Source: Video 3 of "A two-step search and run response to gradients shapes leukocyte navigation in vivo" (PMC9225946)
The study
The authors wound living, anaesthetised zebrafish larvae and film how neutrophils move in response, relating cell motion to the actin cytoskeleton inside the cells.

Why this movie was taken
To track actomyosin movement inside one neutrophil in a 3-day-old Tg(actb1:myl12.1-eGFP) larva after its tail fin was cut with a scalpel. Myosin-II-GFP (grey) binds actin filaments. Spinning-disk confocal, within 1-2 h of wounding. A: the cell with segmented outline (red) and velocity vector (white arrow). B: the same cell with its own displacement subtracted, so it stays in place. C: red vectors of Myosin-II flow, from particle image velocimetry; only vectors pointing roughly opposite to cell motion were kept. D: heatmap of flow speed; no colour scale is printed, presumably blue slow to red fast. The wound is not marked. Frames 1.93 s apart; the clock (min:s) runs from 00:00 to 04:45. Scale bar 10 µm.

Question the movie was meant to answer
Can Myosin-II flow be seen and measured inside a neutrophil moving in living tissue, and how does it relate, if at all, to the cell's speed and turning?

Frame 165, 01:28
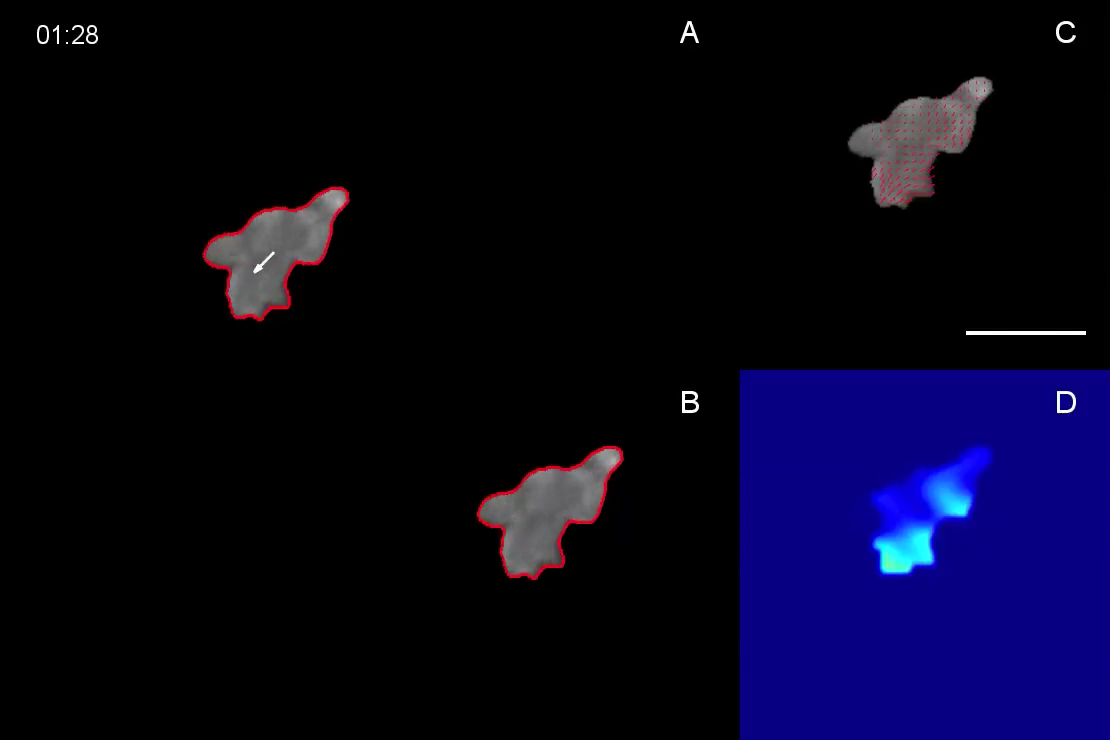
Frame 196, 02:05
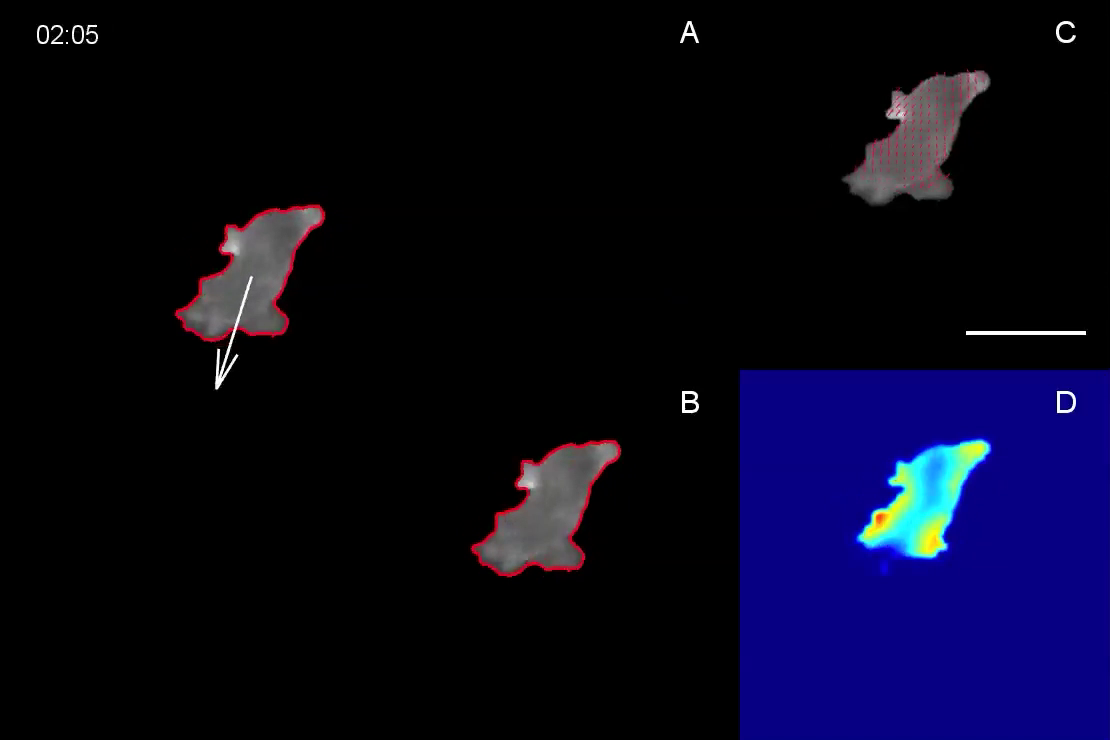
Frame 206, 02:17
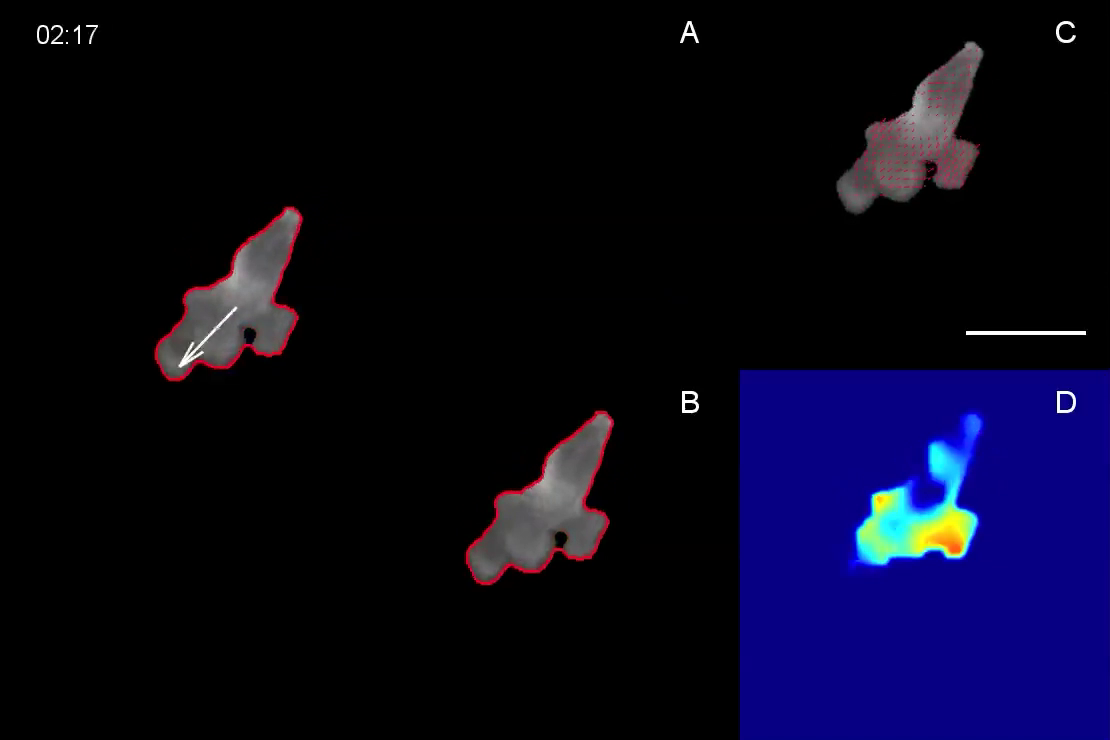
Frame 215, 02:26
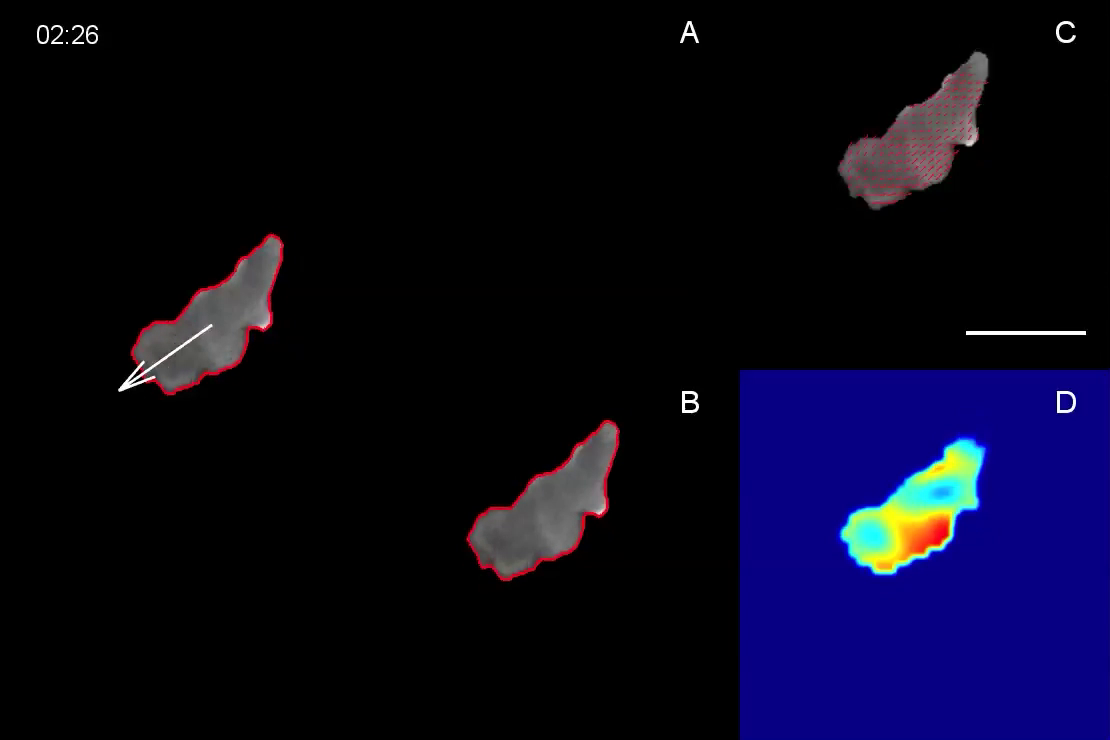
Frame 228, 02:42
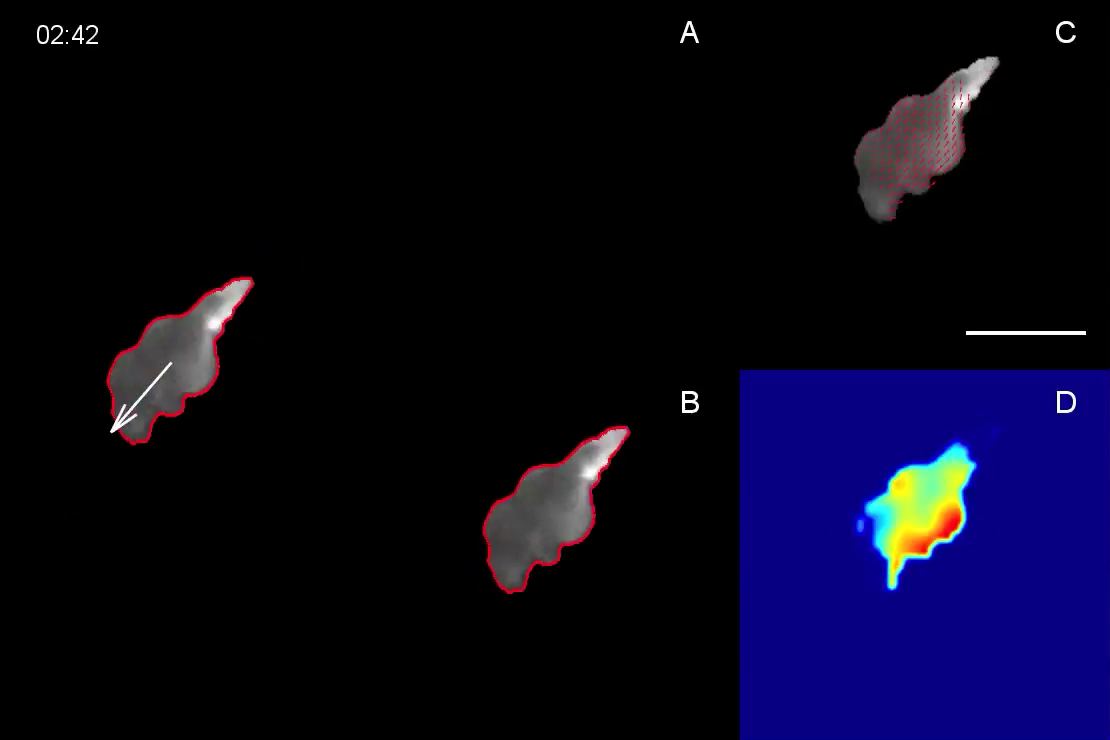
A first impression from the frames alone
Strong measured Myosin-II flow tends to mark the lobe that is failing, not the one that wins. Seen: flow is strongest in the newer lobe at 01:28-01:36 while it narrows, in the old tip at about 01:53 just before it shrinks to a stub, in the losing lobe by 02:17, along the withdrawing wing around 03:20-03:26, and at the losing arm's base up to about 04:12. Lobes gaining ground retain little flow at 03:03, 03:22 and 04:12. This could explain why left/right flow asymmetry predicts turns inconsistently: flow may report lobe fate rather than turn side. Inference: a gripped network would flow little while its lobe extends, whereas a slipping or contracting network would stream back. The trivial alternative is that a lobe lagging behind the cell gains apparent flow once displacement is subtracted. The 02:42-02:51 inner-flank flow beside a growing lobe is a partial counterexample, and the side that narrowed at 01:36 later won.

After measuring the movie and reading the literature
Strong "flow" marks the slower lobe, not fate
In one crawling zebrafish neutrophil the myosin flow map was brighter in whichever front lobe was advancing less at that moment (6 of 6 lobe comparisons with a clear speed difference), but it pointed to the eventual loser in only 4 of 6 contests, and much of the brightness comes from measuring flow relative to the moving cell.

Tests that could not be run come first: there is one cell, no adhesion marker and no second Myosin-II movie, so neither a general rule nor a grip mechanism can be tested. The central test, whether flow predicts lobe fate, came out mixed.

A neutrophil crawling through a larval fin often pushes out two front lobes and keeps one. The first reader saw that the Myosin-II flow map is brightest in the lobe that fails. I inverted the map colours and compared lobes frame by frame. The map was brighter in the lobe advancing less at that moment in 6 of 6 comparisons with a clear speed difference, but in the eventual loser in only 4 of 6 contests. At 1:28-1:40 the brighter lobe later won. Around 3:03 the bright east flank gained ground while the dark west lobe withdrew, at times with almost no flow.

The likely reason for much of the contrast is the reference frame. The authors subtract cell displacement and keep only rearward vectors, so anything standing still in the tissue appears to stream back. Mean map value follows cell speed without lag (r 0.83), as in Fig. 2G. My unfiltered flow measurement recovered imposed shifts and agreed moderately with the map. In the tissue frame, two bright losers were nearly motionless along the cell's path (0.3 and 0.2 µm/min) while the winners' myosin moved forward at 8.0 and 5.0; in a third contest the loser slid back. So the lobes do differ in the tissue frame, but the clearest losers are static rather than streaming. That runs opposite to the idea that a gripped network shows little flow. What holds them is unknown.

Several results go against a simple reference-frame account. Cell speed minus tip speed predicts lobe brightness poorly (r 0.24), and edge motion in the cell frame relates only weakly to it. The east flank slid back while its edge advanced.

Does flow lead? In two contests the map brightened before the tip stalled, and the map keeps a weak lead after controls, including at 12-15 s outside the reader's window. Unsmoothed flow inside the window leads by one frame at most (r 0.05); outside it I did not test.

The parts of the source paper I opened do not compare lobes; a reviewer asked for more than one number per cell. In channels, losing neutrophil-like fronts also slow before retracting, with myosin gathering after the decision. What is left as new is small: network arrest before tip stall, in 2 of 6 contests.

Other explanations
1. Flow reports lobe fate in advance (about 12%).
FOR: 4/6 contests; D higher in the left arm at 4:01-4:11 (104-140 vs 53-76) while its tip still advanced at 10-25 µm/min before stalling near 4:14; D rose in the right lobe at 2:03-2:09 before its tip stalled. With current edge speed controlled, D keeps a small lead in the window (r -0.15, CI -0.28 to -0.04, about 4 s) and, outside it, even at 12-15 s (r -0.17, CI -0.29 to -0.03; r -0.14, CI -0.22 to -0.07).
AGAINST: 2/6 contests go the wrong way. D looks smoothed over 3-5 frames (inferred), which could create the short lead but not the 12-15 s one. Unsmoothed PIV in the window: tissue-frame velocity leads by one frame only (r 0.05, CI 0.01-0.10); cell-frame flow r -0.06 (CI -0.14 to 0.00). PIV was not run over the frames outside the window, so that longer lead is unresolved.

2. Slipping or contracting network as main cause (about 15%).
FOR: backward motion along the lobe axis in W at 1:48-1:58 (-1.2) and W wing at 3:17-3:26 (-5.0).
AGAINST: the two brightest losers are nearly static; the W wing had median D of 2. The E flank slid back yet gained ground.

3. Front-back position (part, not whole): position and D r -0.70, but an edge relation survives its control.

4. PIV noise: a synthetic control passed, but texture is diffuse and tip vectors are few.

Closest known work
Nearest: PMC10150694 (opened at passages). HL60 neutrophil-like cells with two fronts in channels: fronts diverge about 60% of the way, the loser keeps advancing more slowly and retracts at about 90%; myosin accumulates in it after the decision. Same: the loser slows before retracting. Differs: in vitro, intensity and front speed, not flow. Left as new: only per-lobe Myosin-II motion in living tissue, in one cell.
PMC12757058 (opened at passages): winning and losing arms in branched macrophages and HUVECs; flow modelled, actin intensity measured.
PMC7265309 (opened at passages): dendritic cells; Lfc in retracting protrusions, Lfc and myosin light chain in retracting areas; not flow.
PMC2535565 (opened at passages): new adhesions slow actin flow; the grip logic.
PMC5614560 (opened at passages): 3D neutrophil pseudopods; passages found held no flow measurement.
PMC9225946: source.

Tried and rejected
Centroids from panel A failed because the arrow breaks the outline; replaced by outline registration. Raw margin correlations set aside because orientation and position contribute. A lobe model of cell speed minus tip speed did poorly (r 0.24); this went against my reading. The lead in the heatmap was not upheld by unsmoothed PIV inside the window but was not retested outside it. Movies 4 and 8 cannot test the claim. Needed and not possible here: many cells, an adhesion marker, and the raw unfiltered data.

